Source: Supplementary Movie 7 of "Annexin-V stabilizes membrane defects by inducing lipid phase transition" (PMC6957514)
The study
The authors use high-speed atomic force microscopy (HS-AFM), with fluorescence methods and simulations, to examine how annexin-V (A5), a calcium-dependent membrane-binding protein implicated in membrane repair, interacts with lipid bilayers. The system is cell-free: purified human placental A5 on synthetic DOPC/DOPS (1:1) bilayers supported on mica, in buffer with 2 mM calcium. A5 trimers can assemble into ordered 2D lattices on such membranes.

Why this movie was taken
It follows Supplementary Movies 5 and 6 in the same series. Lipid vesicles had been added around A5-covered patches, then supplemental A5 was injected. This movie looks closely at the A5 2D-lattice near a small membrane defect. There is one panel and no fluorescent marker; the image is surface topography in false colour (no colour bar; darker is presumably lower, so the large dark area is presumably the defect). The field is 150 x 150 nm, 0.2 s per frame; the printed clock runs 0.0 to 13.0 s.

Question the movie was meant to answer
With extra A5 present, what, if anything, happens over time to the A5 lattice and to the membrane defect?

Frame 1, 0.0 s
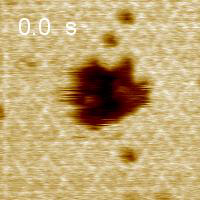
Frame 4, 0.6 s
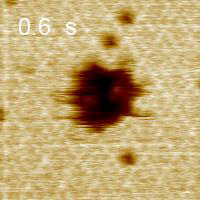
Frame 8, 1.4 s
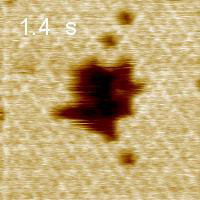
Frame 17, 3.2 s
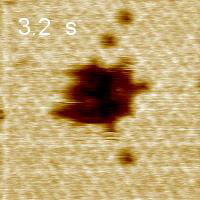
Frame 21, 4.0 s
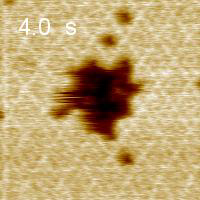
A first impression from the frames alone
A nanometre-scale bilayer defect neither heals nor grows for 13 s, although the protein edge around it keeps rearranging. In the frames, the darker core stays about the same size while trimer-sized units come and go around it. From established knowledge, fluid DOPC/DOPS would be expected to minimise an exposed edge, so small holes in unsupported fluid bilayers tend to close quickly; the mica support could slow this. Inference: rim trimers alone cannot pin the hole, because they leave within fractions of a second while the hole stays put. The lipids under and beside the lattice may be too immobile (solid-like, or depleted of free lipid supply) to flow in. Annexin-V would then preserve a defect by changing lipid mobility, without plugging it.

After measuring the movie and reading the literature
Hole in membrane persists while protein rim flickers
A roughly 30-50 nm hole in one protein-coated membrane keeps its size, to within about 10%, for 13 seconds while proteins come and go at its rim, as the authors already report, but most holes without an ordered protein coat in another movie shrink too slowly for 13 seconds to tell them apart, so this clip cannot show that the protein holds the hole open.

What decides the cause is a matched hole before annexin-V, with it and after chelation, followed for minutes. None of these movies contains that, so the cause is untested.

The observation itself holds, for one hole in one movie. Movie 7 shows a gap in the annexin-V lattice whose deep middle stays while units at the rim come and go. After drift correction the core is 764 +/- 51 nm2 and the floor 1545 +/- 75 nm2, with slopes of -3 +/- 5% and +2 +/- 3% per 13 s. Early and late outlines overlap by 85-90%. An added shrinkage of 10% would have been seen; 5% would not. The rim switches 284 nm2 per frame against 125 for the core, some of it noise. The strictest core threshold falls 13%, not significantly and in a range clipped to black, so slow loss there is not excluded.

Depth is uncertain. By comparison with Movie 6, most of the floor lies below bilayer level and is probably mica; the 'shelf' may be adsorbed protein and tip blur.

The reader's explanation is that annexin-V keeps the hole by making lipids less mobile. The paper measures slower, more ordered lipid, but diffusion remains at 0.4 um2/s, enough to cross 40 nm in about a millisecond (inference). Movie 5 gives a partial control. Among holes away from the ordered lattice, 9 of 10 keep more than half their area over about 106 s (6 of 7 and 9 of 11 at other thresholds). They are not static: 9 of 10 slopes are negative, median about -3% per 13 s, and one hole nearly closes. Nine of the ten rates fall inside Movie 7's core interval, though its floor interval excludes four. One Movie 6 defect with partly lattice-free border also persists; a second appeared to grow but lies in a tilted corner. In Movie 2 gaps close while vesicles arrive. In other work, holes in plain DOPC on mica persisted to a later scan but shrank.

I infer, at about 60%, that the support and the lack of spare lipid explain most of the persistence in this clip. That annexin-V slows closure is compatible with everything measured. The control is one movie, contains mobile annexin-V, and its holes have other histories.

The observation is not new. The authors state that annexin-V rearranged at lattice borders and never resealed small defects, outline this hole in Fig. 7d, and name stabilisation by lipid ordering in their title. What remains is a measured limit and a caution about the length of the clip.

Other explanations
1. A5 orders and slows the lipid and so preserves the hole (authors; reader). For: FRAP to ~15% on glass, Laurdan GP 0.01 to 0.17, thickness 3.15 to 3.45 nm; slow shrinkage of 9 of 10 lattice-free holes against no detected shrinkage in 1 lattice-surrounded hole. Against: 9 of 10 lattice-free holes still persist for ~106 s; diffusion is slowed, not stopped. Not tested: matched hole with and without A5. As the main cause about 30%.
2. Rim trimers plug or pin the hole. Against: rim switches while floor area is steady. Pinning by the steady lattice behind the rim is untested. About 5%.
3. Tip-shape or display effect for the hole as a whole. For: clipped black, edge broadening. Against: much wider and deeper than single vacancies (minimum about 0.35), fixed floor features. About 5%. Separately, about 60% that the 'shelf' is not a bilayer terrace but mica with adsorbed material and edge blur: the median histogram shows no separate shelf peak except a weak one near 0.14. If it is a terrace, the bilayer hole is only about 23-31 nm, and the -13% slope of the strictest core matters more.
4. The scanning tip holds or freezes the hole. Untested; setpoint gentle.

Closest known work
Nearest: PMC6957514 (source; opened): same movie, same observation, same lipid-ordering mechanism. What is left is only a number (area constant within ~10%) and a caveat from its own Movie 5 (9 of 10 lattice-free holes persist, slowly shrinking).
PMC3588056 (opened): fluid DOPC on mica in water; holes made by dewetting are still there on a later scan, decreased in size. Same: holes in fluid bilayer on mica without A5 persist while shrinking. Differs: no PS, Ca2+ or A5; larger scale, slower imaging.
PMC6037701 (opened): A5 rolls up PS bilayer patches from free edges on double supported membranes; contrast with a static edge on mica.
PMC9778525 (opened): HS-AFM of annexin V lattices; passages returned show no hole-stability result.
PMC5696365, PMC6255864, PMC10682239: not opened, abstracts only.

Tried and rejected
Fixed-threshold areas in Movie 5: 16 of 17 dark regions had negative slopes, from +0.8 to -20.6% per 13 s. Confounded by falling contrast, and some regions touch the frame edge or lattice. Half-depth areas per hole: 6 of 7 fell and 1 rose, but this measure hides a closing gap as its depth falls (0.23 to 0.08). Both were replaced by areas scaled to each frame's bilayer-to-mica depth, for holes away from ordered lattice. Individual 13-s windows there are noisy: 36 of 90 within +/-10%, 58 of 90 negative, median -3.9%; so single windows do not discriminate. My earlier wording 'no consistent sign' was too generous and is withdrawn.
Converting the colour index to nanometres was dropped: index ratio ~0.35 against the paper's height ratio ~0.5, and black is clipped. Movie 6 defect 1 (+40% per 13 s, i.e. apparent growth) was not used for the claim: baseline tilt and frame edge. It is evidence against stability if real. Movie 6 and 7 holes could not be shown to be the same object.

